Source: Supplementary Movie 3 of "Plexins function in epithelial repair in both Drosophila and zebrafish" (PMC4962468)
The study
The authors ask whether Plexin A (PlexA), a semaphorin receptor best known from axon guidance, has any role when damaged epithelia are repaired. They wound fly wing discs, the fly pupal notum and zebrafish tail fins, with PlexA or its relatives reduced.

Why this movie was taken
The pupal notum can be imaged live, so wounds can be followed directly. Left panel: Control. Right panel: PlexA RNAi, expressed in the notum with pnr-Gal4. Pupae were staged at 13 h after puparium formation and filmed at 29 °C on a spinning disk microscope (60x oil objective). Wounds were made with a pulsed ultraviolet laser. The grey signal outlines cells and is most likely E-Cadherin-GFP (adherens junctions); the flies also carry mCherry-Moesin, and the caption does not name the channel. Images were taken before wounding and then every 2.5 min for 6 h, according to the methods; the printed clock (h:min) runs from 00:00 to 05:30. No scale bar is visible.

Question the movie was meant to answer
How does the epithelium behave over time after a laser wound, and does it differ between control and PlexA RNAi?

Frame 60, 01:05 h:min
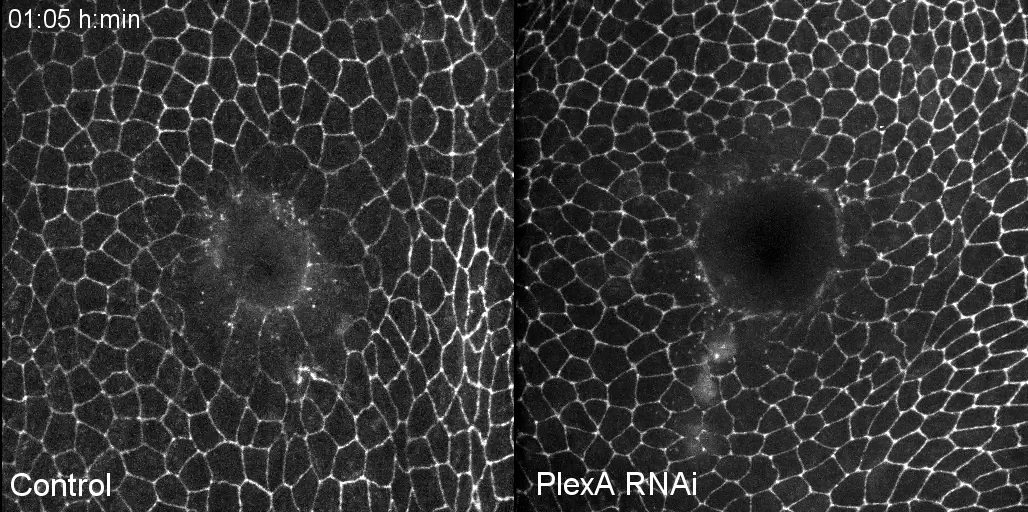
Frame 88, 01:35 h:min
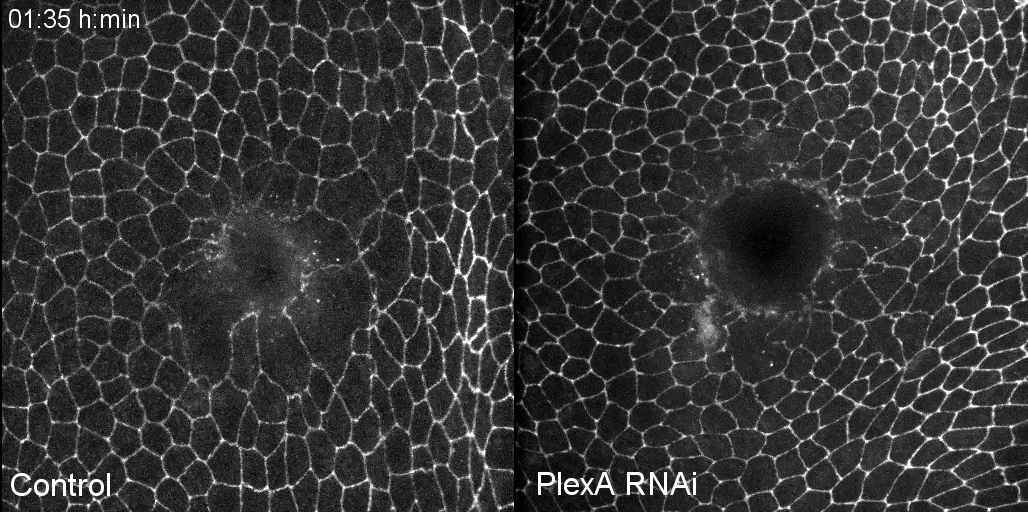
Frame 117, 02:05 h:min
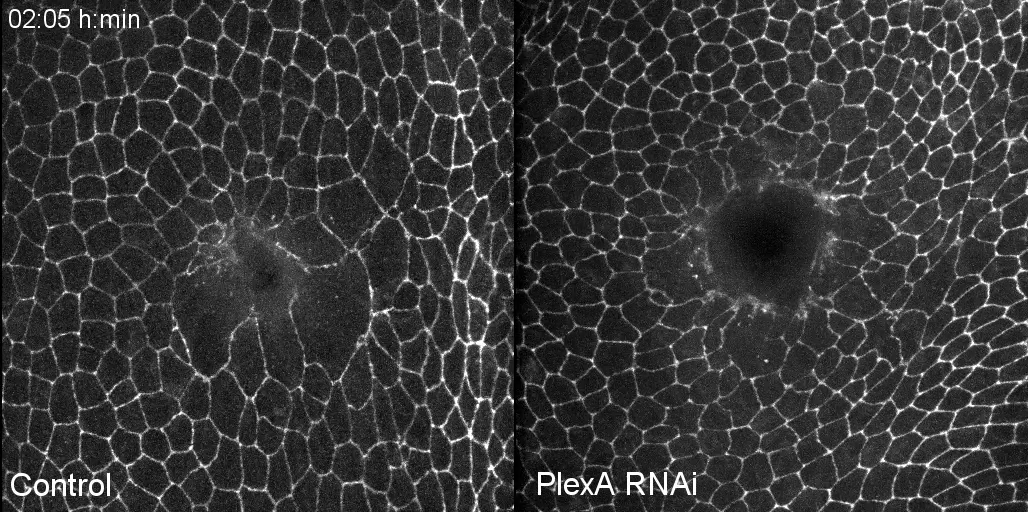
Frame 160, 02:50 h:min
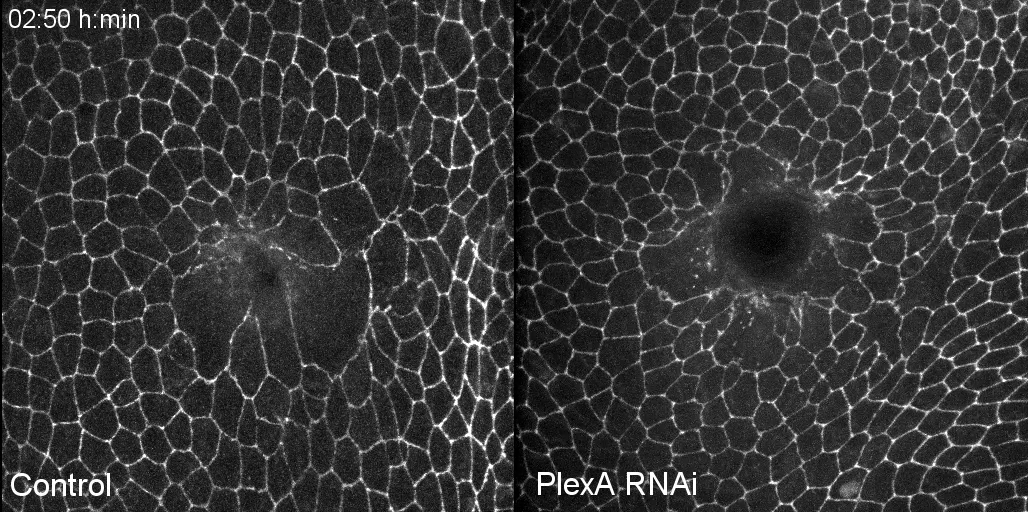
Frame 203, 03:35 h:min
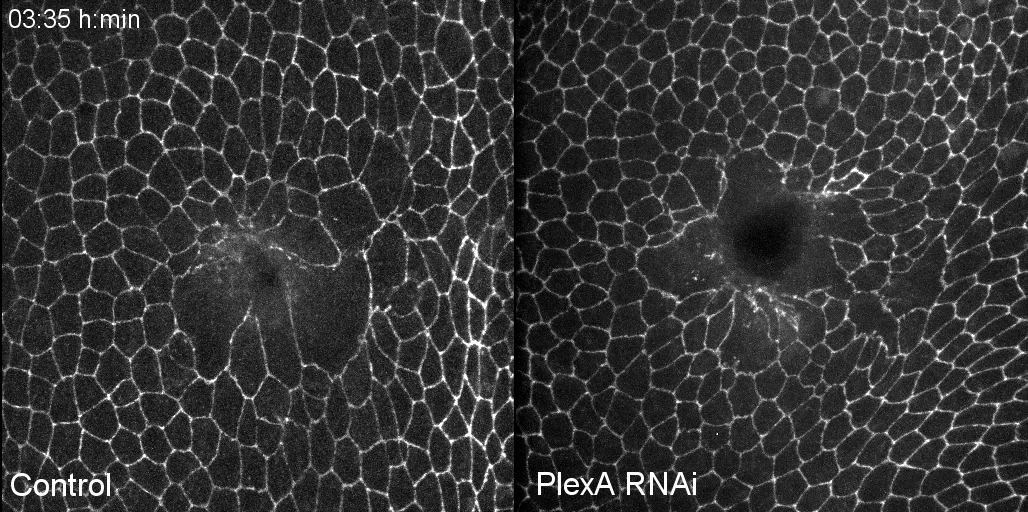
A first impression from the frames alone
Recruitment of the surrounding tissue is delayed without PlexA, while early edge remodelling starts on time. From 00:20 to 00:40 both gaps lose a similar share of area and both rims gather puncta. The tissue behind the PlexA-depleted edge, however, barely draws in until about 02:05, then contracts 1.5 to 2 times faster and keeps going to 05:30. The movie therefore shows edge behaviour and bulk recruitment separating in time, rather than uniformly slow closure. Inference: PlexA may be needed for the rows behind the edge to yield, change shape or transmit tension, with a slower route taking over later. A larger wound, different notum region or developmental flow could also do this with one wound per genotype.

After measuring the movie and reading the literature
Without PlexA, tissue around one wound lags
In the single fly wound filmed with reduced Plexin A, the tissue a few cells back from the hole drew in about a third to half as fast as in the single control wound, even when compared at the same fraction of closure, and then sped up gradually over hours.

The tests that would settle this finding, matched wounds and row-by-row perturbation, cannot be run: the movie holds one control and one PlexA RNAi wound, and no other movie shows this tissue wounded. What follows describes two wounds.

When a sheet closes a hole, the edge moves and the cells behind must follow. The first reader proposed that without PlexA the edge starts on time while the tissue behind is late. The lag behind the edge is there. By 125 min a ring of tissue one to three rows out kept about 70% of its area in the control and 89-93% in RNAi. The tracking recovers known synthetic contractions to within 0.5%. After removing drift, all 12 control sectors moved in faster than the RNAi median, and 8 to 10 beat the fastest RNAi sector. At about half closure, the ring had given up 0.67-0.76 starting-gap areas in the control and 0.28-0.37 in RNAi, so simple slowing is a poor fit.

Three parts of the description are weaker. The equal early gap loss depends on how the rim is drawn: 13% against 15% automatically, 8% against 21% by eye. The later rise in RNAi is a ramp, faster in 9 to 11 of 12 sectors, not a switch at 02:05. Timely rim puncta were not established. The control is a still after 02:15, so nothing can be said about it later.

Cause is untested. A sheet that remodels poorly fits best: the paper finds less mobile E-cadherin and wiggly junctions in PlexA RNAi notum. But this needs no special role for rows behind the edge. A mismatch is nearly as likely: the RNAi wound is 1.5-1.9 times larger, lies in another region with smaller cells, and the difference is mostly along one axis, shrinking to 1.6-1.9 fold at the sides. Large borderless cells also seem to appear later in RNAi (by eye), and cell fusion speeds notum closure.

The paper partly contains this: Fig. 2a plots, for six and five wounds, curves that nearly coincide at 40 min and then part. Rows behind the edge are known to matter in the embryo. What remains is a measured lag behind the edge in one wound, worth repeating in the authors' other wounds, matched for size and region.

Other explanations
1. Larger wound, different notum region or developmental flow (about 35%). For: gap 1.5-1.9x larger; control lies beside compressed cells, probably the midline, and has larger cells (about 800 against 615-700 px2); control far field drifts 22 px; the difference is mostly along one axis and falls to 1.6-1.9x in side sectors; late RNAi motion is uneven (55, 10, 24, 48 px by quadrant). Against: ring area ignores translation, 12 of 12 control sectors exceed the RNAi median, and the gap-normalised result holds. Developmental shear or contraction is not excluded.
2. Late or fewer fused large cells in RNAi (about 10%). For: large borderless cells line the control rim by about 01:05-02:05, in RNAi from about 02:05-03:35 (by eye, not counted); fusion speeds notum closure. Untested: no nuclear or mixing marker.
3. Uniformly slow closure (about 8%). Against: phase comparison differs 2-4x. For: it rests on edge traces that disagree in the first 20 min.
4. Artefact (about 2%). The held control invalidates late comparison only; synthetic tests recover known contraction. Out-of-focus tissue at the RNAi pit remains possible.

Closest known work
Nearest: PMC4962468 (opened): same experiment; slower closure, early near-overlap of curves, less mobile E-cadherin. Left as new: only the motion of tissue behind the edge, in one wound per genotype.
PMC3994776 (opened at passages): embryo epidermis; rows behind stretch, shrink junctions and intercalate, and blocking actomyosin there stops the edge. Same principle; no plexin, other stage.
PMC13597085 (opened at passages): pupal notum; cell fusion speeds closure, Atg1 RNAi with pnr-Gal4 slows it; slight lag on the pnr-Gal4 side even in controls. No PlexA in passages read.
PMC8517024 (opened at passages): Plexin-B2 and RAP1/2 set contractility and adhesion in human stem cells; passages read show no wound.
PMC9616804, PMC6826034: seen in search results only, not opened. Two plexin searches found no other PlexA epithelial wound paper.

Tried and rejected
Dense TV-L1 flow gave no output; replaced by a faster flow, checked at three scales and on synthetic contractions. Raw quadrant motion rejected as drift-contaminated. Control trace after about 100 min and RNAi trace after about 220 min rejected. Equal early gap loss downgraded: eye fit gives 8% against 21%. Rim puncta timing inconclusive. Rings from before wounding show no net RNAi contraction by 20 min at r 140-160 (+321, +638 px2), against -990 and -124 in control, so part of the control lead may predate 20 min; flow across the wounding step is uncertain.

